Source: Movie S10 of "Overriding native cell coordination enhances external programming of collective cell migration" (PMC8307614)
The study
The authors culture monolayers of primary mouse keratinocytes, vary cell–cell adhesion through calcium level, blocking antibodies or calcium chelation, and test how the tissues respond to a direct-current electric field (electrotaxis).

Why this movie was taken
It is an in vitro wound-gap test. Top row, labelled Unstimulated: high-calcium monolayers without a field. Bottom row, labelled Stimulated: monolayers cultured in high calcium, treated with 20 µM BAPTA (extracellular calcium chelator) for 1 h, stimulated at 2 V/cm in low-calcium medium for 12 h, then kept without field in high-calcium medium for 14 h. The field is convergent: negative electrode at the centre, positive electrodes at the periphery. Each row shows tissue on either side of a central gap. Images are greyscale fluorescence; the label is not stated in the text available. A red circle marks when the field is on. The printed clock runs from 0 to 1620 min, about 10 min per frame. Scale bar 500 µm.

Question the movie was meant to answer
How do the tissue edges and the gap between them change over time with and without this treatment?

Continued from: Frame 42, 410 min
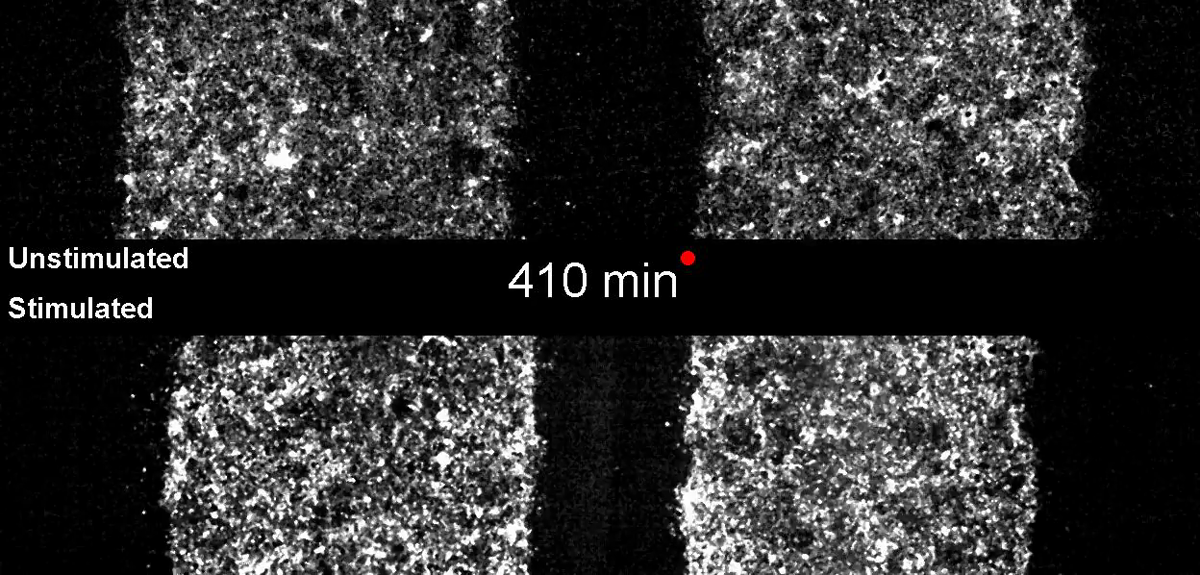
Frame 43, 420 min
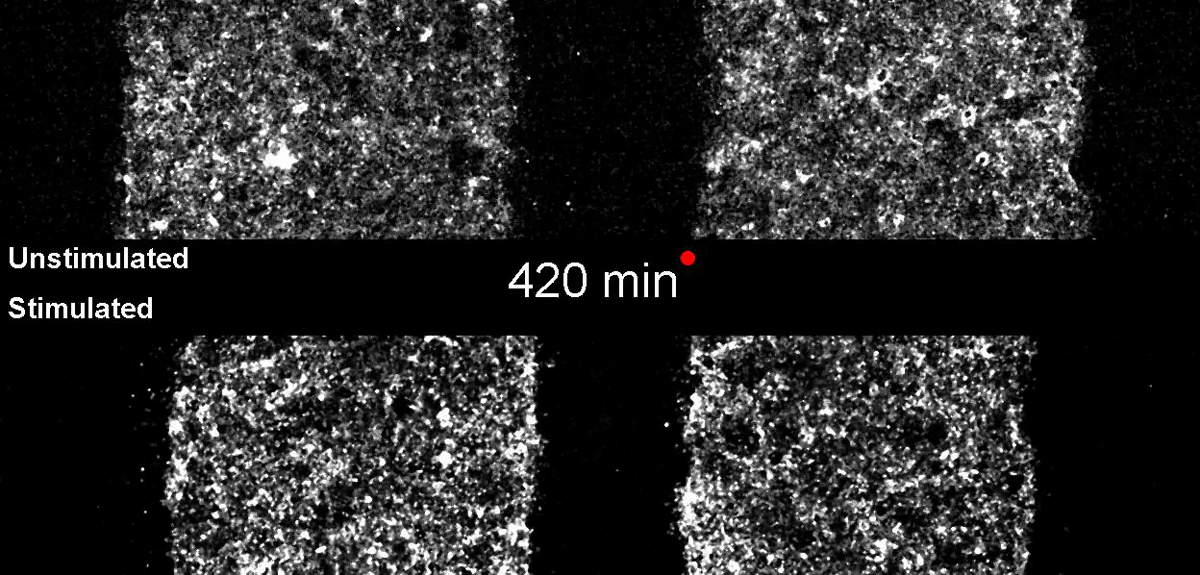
The treated keratinocytes continue their slow drift toward the cathode, six hours into the field. In the sheet with the bulging front, a bright pair of cells far behind the edge, a ring-shaped cell and clusters nearer the gap all shift slightly gapward by similar amounts, while control cells stay put. The facing sheet's bright pair moves marginally the opposite way. The step is near the limit of what can be read, but its shared direction fits cells throughout each sheet remaining polarised, probably crawling on their own traction. The fronts gain almost nothing measurable in 10 minutes.

Dark spaces reappear across the treated tissue as the gap background dims, with neighbouring cells in place, so this supports an imaging change, not junctions opening. The patches behind the bulging front stay dark in both frames and move with their neighbours. They are probably sparse or dimly labelled areas; small holes remain possible, but none visibly widens.

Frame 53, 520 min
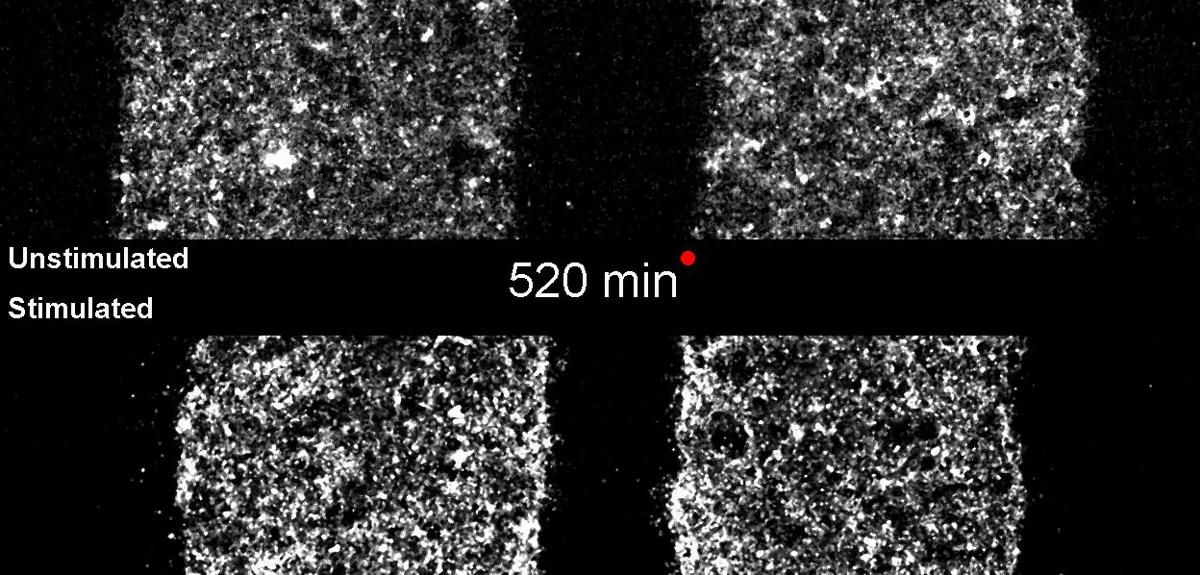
The treated keratinocytes keep both sheets converging on the cathode, more than seven hours into the field. Over these 100 minutes, the bright pair inside one sheet, its gap-facing front and its withdrawing anode-side edge all move gapward by similar amounts, and the facing sheet shifts the opposite way. This supports continued crawling throughout the tissue, with cells probably renewing their cathodal polarity. The treated gap narrows by roughly a sixth, while the control gap barely changes and its central cells stay put.

Small bright specks behind one trailing edge hold their places as the sheet withdraws, and more of them appear. They are probably debris or a few cells that no longer follow, but the rear remains coherent.

Behind the bulging front, one dark patch looks rounder and more sharply outlined as it travels with the sheet. Its brightness stays at about three-tenths of its surroundings, as before, so the sharper outline comes mainly from the whole sheet looking brighter. It is probably a stable sparse or dimly labelled area; nothing here shows cells separating.

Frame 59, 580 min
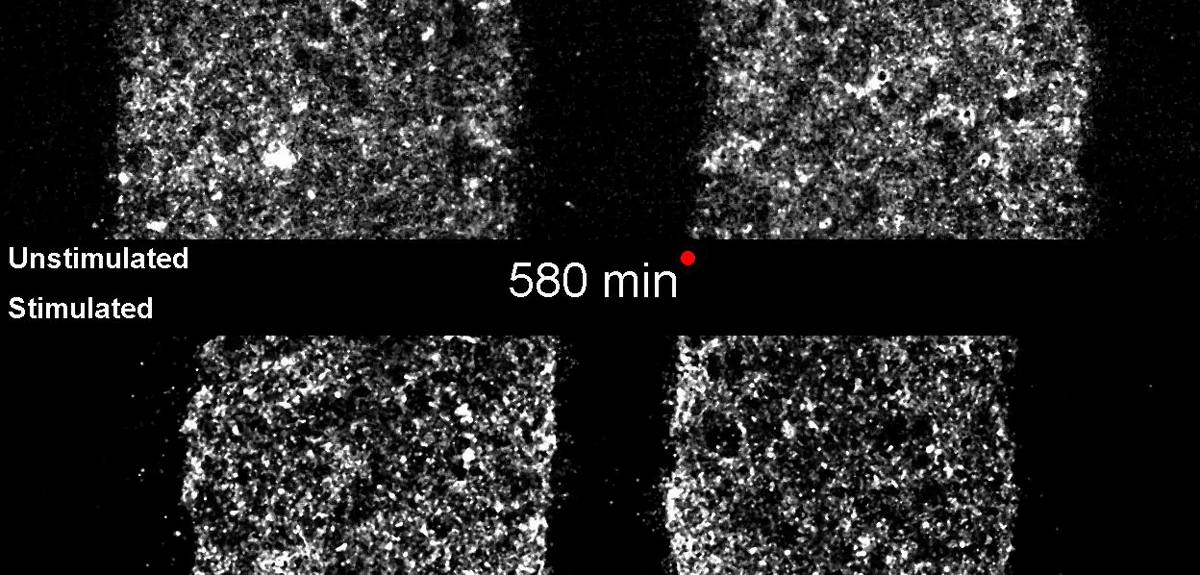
The treated keratinocytes keep crawling toward the cathode nearly nine hours into the field, with no further loss of speed. The bright pair in one sheet moves gapward in small, even steps and stays together, a bright cell in the facing sheet travels about as far the opposite way, and both anode-side edges withdraw by similar amounts. Control cells hold their places, so only the treated gap narrows clearly.

Fronts, interiors and rears advance by nearly the same distance over this hour. Since the start, however, the strip of tissue between recognisable interior cells and the front has shortened by about an eighth in one sheet and a sixth in the bulging one. Cells are therefore packing up behind both fronts, the opposite of a sheet stretched by leaders and consistent with every cell being steered. Both fronts are also brighter than their interiors, which would fit crowded or thicker tissue.

The round dark patch behind the bulging front moves with its neighbours and does not widen, and small bright spots persist inside it, as expected for a sparse or dimly labelled area. The overall darkening of that sheet comes without rearrangement of its cells, so it does not indicate cell loss.

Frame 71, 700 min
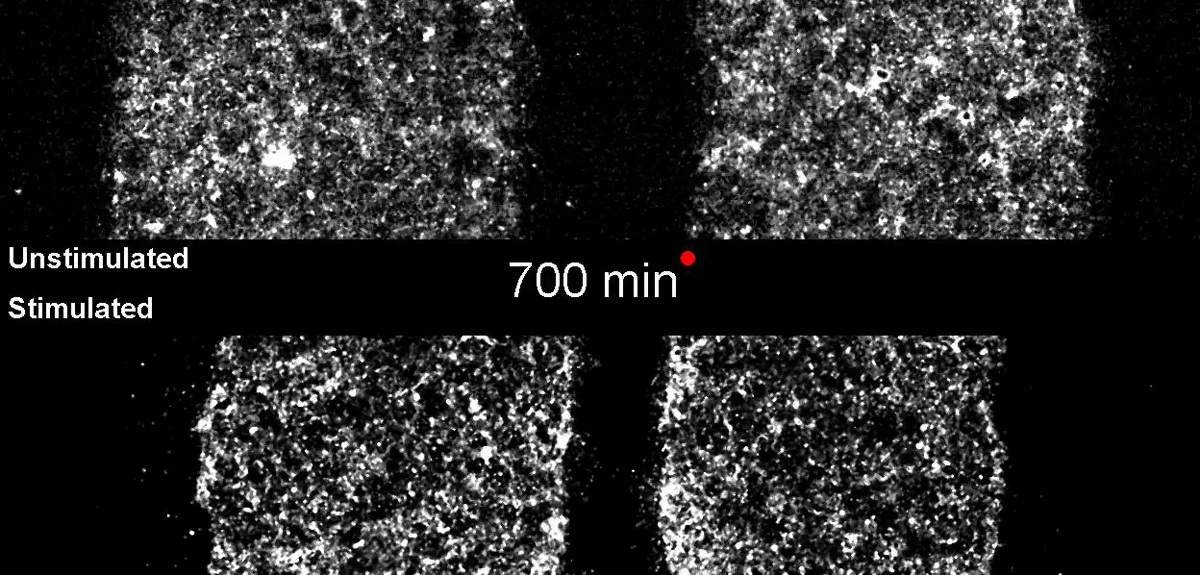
The treated keratinocytes are still steered toward the cathode nearly eleven hours into the field, and their gap narrows by roughly a quarter while control interior cells stay put and their edges gain little. In the sheet without the bulge, front, bright interior cells and anode-side edge advance almost equally, so it packs no further during this interval. The facing sheet's edges advance only about two-thirds as far, and its front gains less than its interior, so cells keep packing up behind the bulge. Both fronts now have a bright rim. Crowding would fit, although damaged cells could contribute: in the study's companion recording of a BAPTA-treated sheet, a dye for damaged cells marks the cathode-facing edge during stimulation.

The round dark patch behind this front breaks up and fills partly with textured signal while the gap stays dark, so neighbouring cells have probably moved in. Dim specks ahead of the fronts keep pace with them, which suggests loosely attached edge cells or their protrusions, with debris less likely.

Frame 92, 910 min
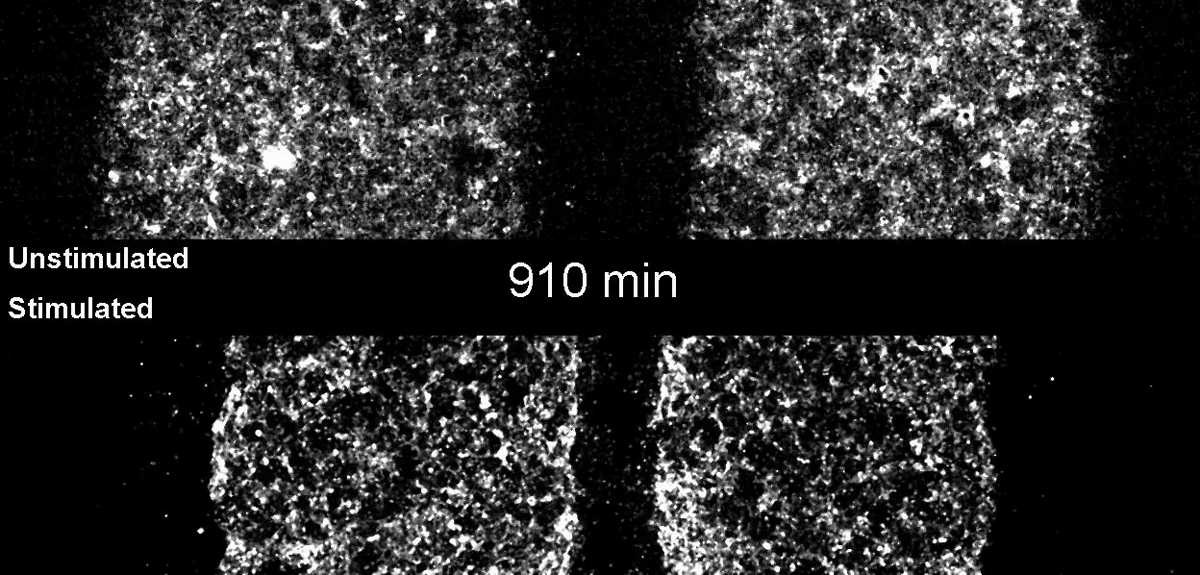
The treated keratinocytes stop migrating once the field is removed, so their drive toward the cathode depends on the field and carries almost no momentum. The marker is present at 780 min and gone by 790, matching 12 h of stimulation. Cells throughout both sheets move gapward at nearly their usual pace until switch-off and are still by about 810 min. The fronts and anode-side edges likewise hold nearly still, leaving the gap at about three-tenths of its starting width. Without the cue, cathode-facing signalling and actin polarity probably decay; calcium restored at this step could also brake cells by rebuilding cadherin contacts, and the two effects cannot be separated here. Kidney epithelial sheets instead kept a directional memory at their centre and recoiled at the trailing edge (PMC8962779); neither appears here.

The treated rears do not spread back outward. Dim specks become more widespread between the fronts but stay sparse behind the rears, possibly thin edge cells or protrusions, though debris is not excluded. Control edges keep creeping out slowly around static centres.

The area behind the formerly bulging front stays partly dark, so any filling by neighbouring cells remains incomplete.

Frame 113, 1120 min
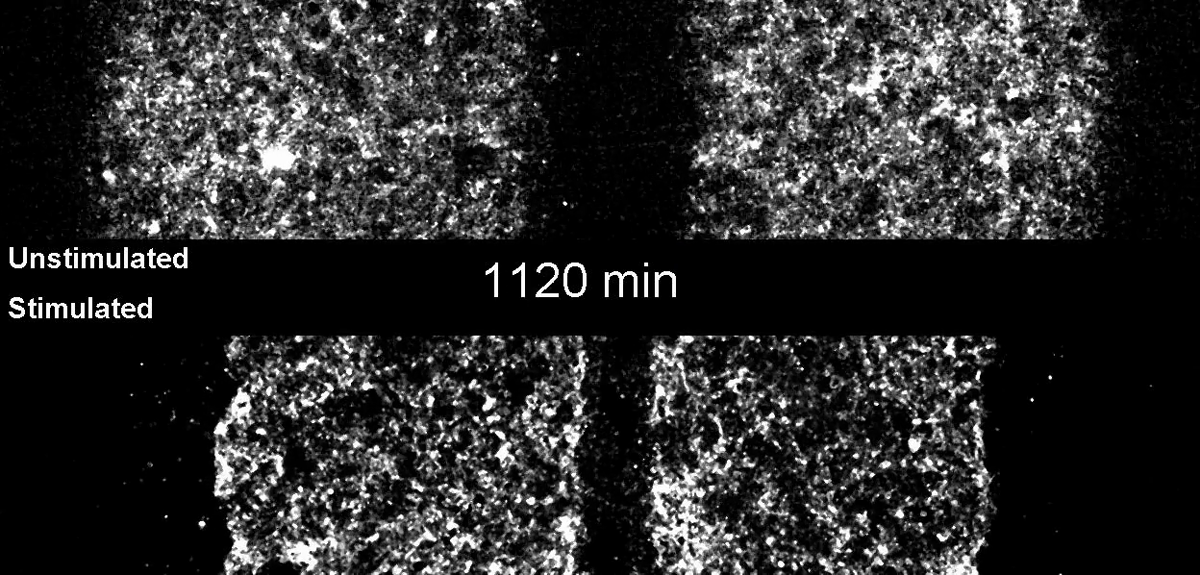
The treated keratinocytes stay nearly parked more than five hours after the field ends, so the cathodal drive has not returned and the sheets neither run on nor spring back. Recognisable bright cells deep inside both sheets barely move and keep their neighbours. The fronts edge inward, closing about a seventh of the remaining gap, far more slowly than under the field. Because the deep cells stay fixed, this probably reflects edge crawling and the crowded frontal strip loosening.

The rear margins do not spread outward; both draw in slightly, one forming shallow concave bays between more prominent stretches. Parts of the front and rear margins develop thin, continuous bright outlines. With calcium restored, edge cells are probably rebuilding cadherin contacts and tightening along the border, perhaps with an actin cable, but the unidentified label cannot confirm this. Such cohesion could help explain the missing outward crawl.

Dim texture increases between the treated fronts but stays sparse behind the rears. It is possibly flat edge cells or their protrusions, without a bright bridge. The control edges keep creeping outward a little around static centres, and their gap remains wider.

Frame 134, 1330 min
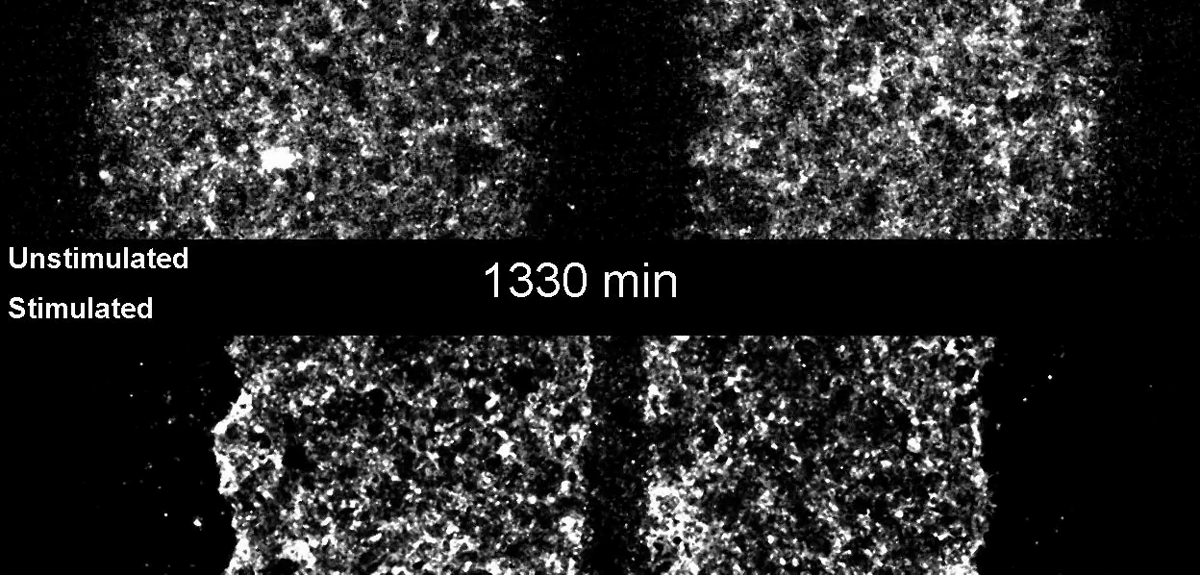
The treated keratinocytes now close their gap only by slow creep at the facing fronts, more than nine hours after the field ended. Both fronts edge inward gradually, narrowing what remains by roughly a fifth, while recognisable bright cells farther inside both sheets stay almost fixed beside the same neighbours. The strip behind each front lengthens, so cells crowded there during stimulation are spreading forward. This is edge movement, unlike the whole-sheet transport under the field, and resembles ordinary crawling into free space. The rear margins face free space too, yet do not spread; residual front–rear differences in polarity or substrate could explain this, but neither is shown.

At one rear the concave bays draw in a little further while the tip between them holds, deepening a scalloped outline. That pattern would fit a border under tension anchored at a few points. The static interiors fit restored cadherin cohesion, though loss of the cue alone could suffice.

Dim texture now covers about half of the treated gap and has brightened to about a seventh of the tissue's level at its centre, but stays sparse beyond the rears. Thin cells or protrusions spreading from the fronts are plausible; no bright, continuous tissue joins the sheets. The control gap stays wider and nearly unchanged.

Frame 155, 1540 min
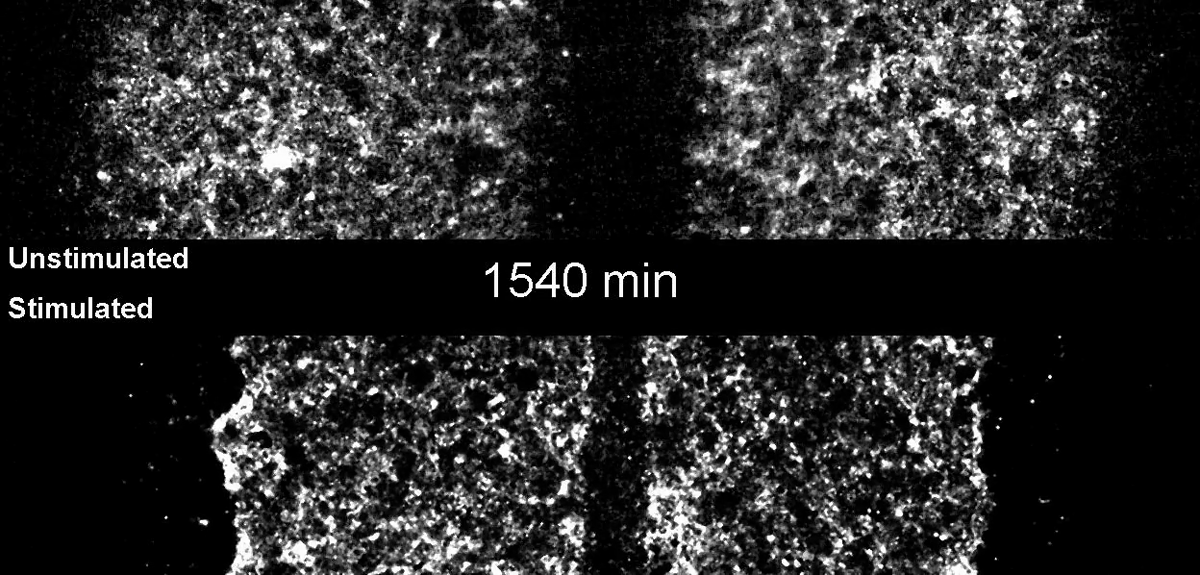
The treated keratinocytes are now almost immobile, nearly 13 hours after the field ended. Both facing fronts nearly hold their lines, interior bright cells keep their places and neighbours, and the bright fronts close only about a twentieth of the remaining gap. The front creep seen up to 1330 min has therefore largely run out.

The control edges creep on very slowly around their wider gap, at about the same pace as the treated fronts, and the blur that comes and goes there is defocus. From other work, high calcium strengthens keratinocyte junctions and promotes differentiation, which could slow crawling in both tissues, but neither is measured here.

One treated rear is the exception: its bright-rimmed concave bays draw in a little further while the tip between them stays put. A border under tension would do this, although the label does not show actin or myosin. Neither rear spreads, so the field-driven displacement persists. Dim texture between the facing fronts brightens further, to nearly a fifth of the tissue's level, and is now faintly present across much of the gap. Thin, flattened cells are a plausible source because the space behind the rears stays almost dark, but no bright, continuous tissue joins the sheets.

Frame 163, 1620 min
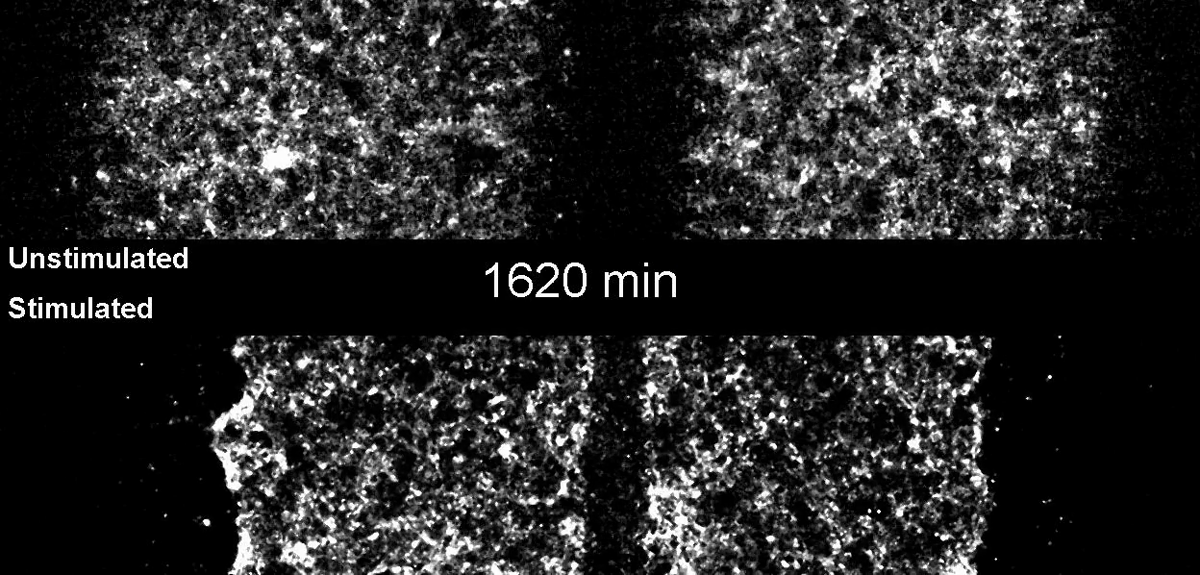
The treated keratinocytes remain parked to the end of the movie, 14 hours after the field stopped. Over these last 80 minutes both facing fronts, the bright-outlined rears and recognisable interior cells essentially hold their positions, and the control tissue is almost equally still apart from passing defocus. The sheets therefore keep their field-driven displacement, with no delayed recoil or rear spreading, as expected if the cells have re-anchored to the substrate and, probably, to one another through restored cadherin junctions.

The space between the bright treated fronts ends at about a fifth of its starting width and roughly a quarter of the control's. A dim, granular layer spans much of it, probably thin cells, but no bright, continuous tissue crosses, so complete closure is not shown. Nearly nine-tenths of the gain came while the field was on, which ties the transport to the field. This pair alone cannot show that loosened junctions were needed, because the control lacked both chelation and field. The study's single-sheet recordings help: over 8 h of field, a high-calcium sheet without BAPTA moved only about a sixth as far as one given BAPTA and low calcium.

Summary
Keratinocytes can crawl toward a cathode, while calcium-dependent cadherin contacts bind them into sheets. The control sheets spread slowly from every edge around static centres, as when mainly border cells respond to free space. The treated sheets held their positions until the field came on at 60 min. Cells at all depths began converging on the central cathode within 10 to 20 min, reached peak speed after about an hour, slowed to roughly half of it by 200 min, and then kept a nearly steady pace to 780 min. Whole sheets moved: fronts advanced, anode-side edges withdrew, and sheet widths stayed nearly constant. Probably each cell sensed the field and pulled for itself, though neighbours may also have transmitted force. The early slowing resembles partial adaptation. After the field ended, between 780 and 790 min, transport stopped within about 20 to 30 min without recoil. The fronts then crept in, mainly from 910 to 1330 min, while deep cells stayed fixed and one rear drew into concave bays. Restored calcium probably rebuilt contacts, but loss of the cue alone could explain the stop.

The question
Partly answered. The edges and gap are clear. Both gaps start similarly wide (0 min; the treated one slightly wider). The control gap narrows slowly by outward spreading and keeps about four-fifths of its width between bright edges, or two-thirds to three-quarters if its dim fringe is counted. The treated gap narrows to just over a third by 700 min, three-tenths at switch-off and about a fifth by 1620 min, almost nine-tenths of the gain coming under the field, while the rear edges follow inward. A dim granular layer, probably thin cells, gradually spans much of the remaining gap, but no bright, continuous tissue joins the sheets, so closure is accelerated but not shown to be complete. This pair alone combines chelation, low calcium and field. In the study's single-sheet recordings, 8 h of field moved a high-calcium sheet without BAPTA about a sixth as far as a sheet given BAPTA and low calcium, and BAPTA followed by high calcium gave an intermediate result. Weakened adhesion therefore probably enables the transport, although calcium also affects other processes.

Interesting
1. Interior cells and both edges of each treated sheet start together and travel similar distances. This suggests distributed traction rather than towing by leaders. I am confident of the movement, moderately of the mechanism. Traction-force maps, or blocking PI3K or Rac only in edge cells, would test it.

2. The treated rears do not respread after the field, although control edges crept into free space. One rear becomes scalloped, its bright-rimmed bays drawing inward from about 910 to 1540 min while the tip between them stays put. A contractile actomyosin border is a likely cause; lasting rear polarity or altered substrate are alternatives. I am confident of the shape change, but unsure of the cause. Imaging actin and phospho-myosin, cutting the border by laser, or reversing the field would help.

3. Both fronts brighten during stimulation, and the tissue just behind them shortens, by about a seventh in one sheet and a quarter in the bulging sheet, then partly lengthens again as the fronts creep in. Cells probably pile up at the fronts and later spread. Damaged cells may add to the bright rim, because in the companion recording of a BAPTA-treated sheet a damage dye marks the cathode-facing edge. Confidence is moderate for crowding and low for the rim; nuclear tracking, confocal height measurements and a death stain in this gap would decide.

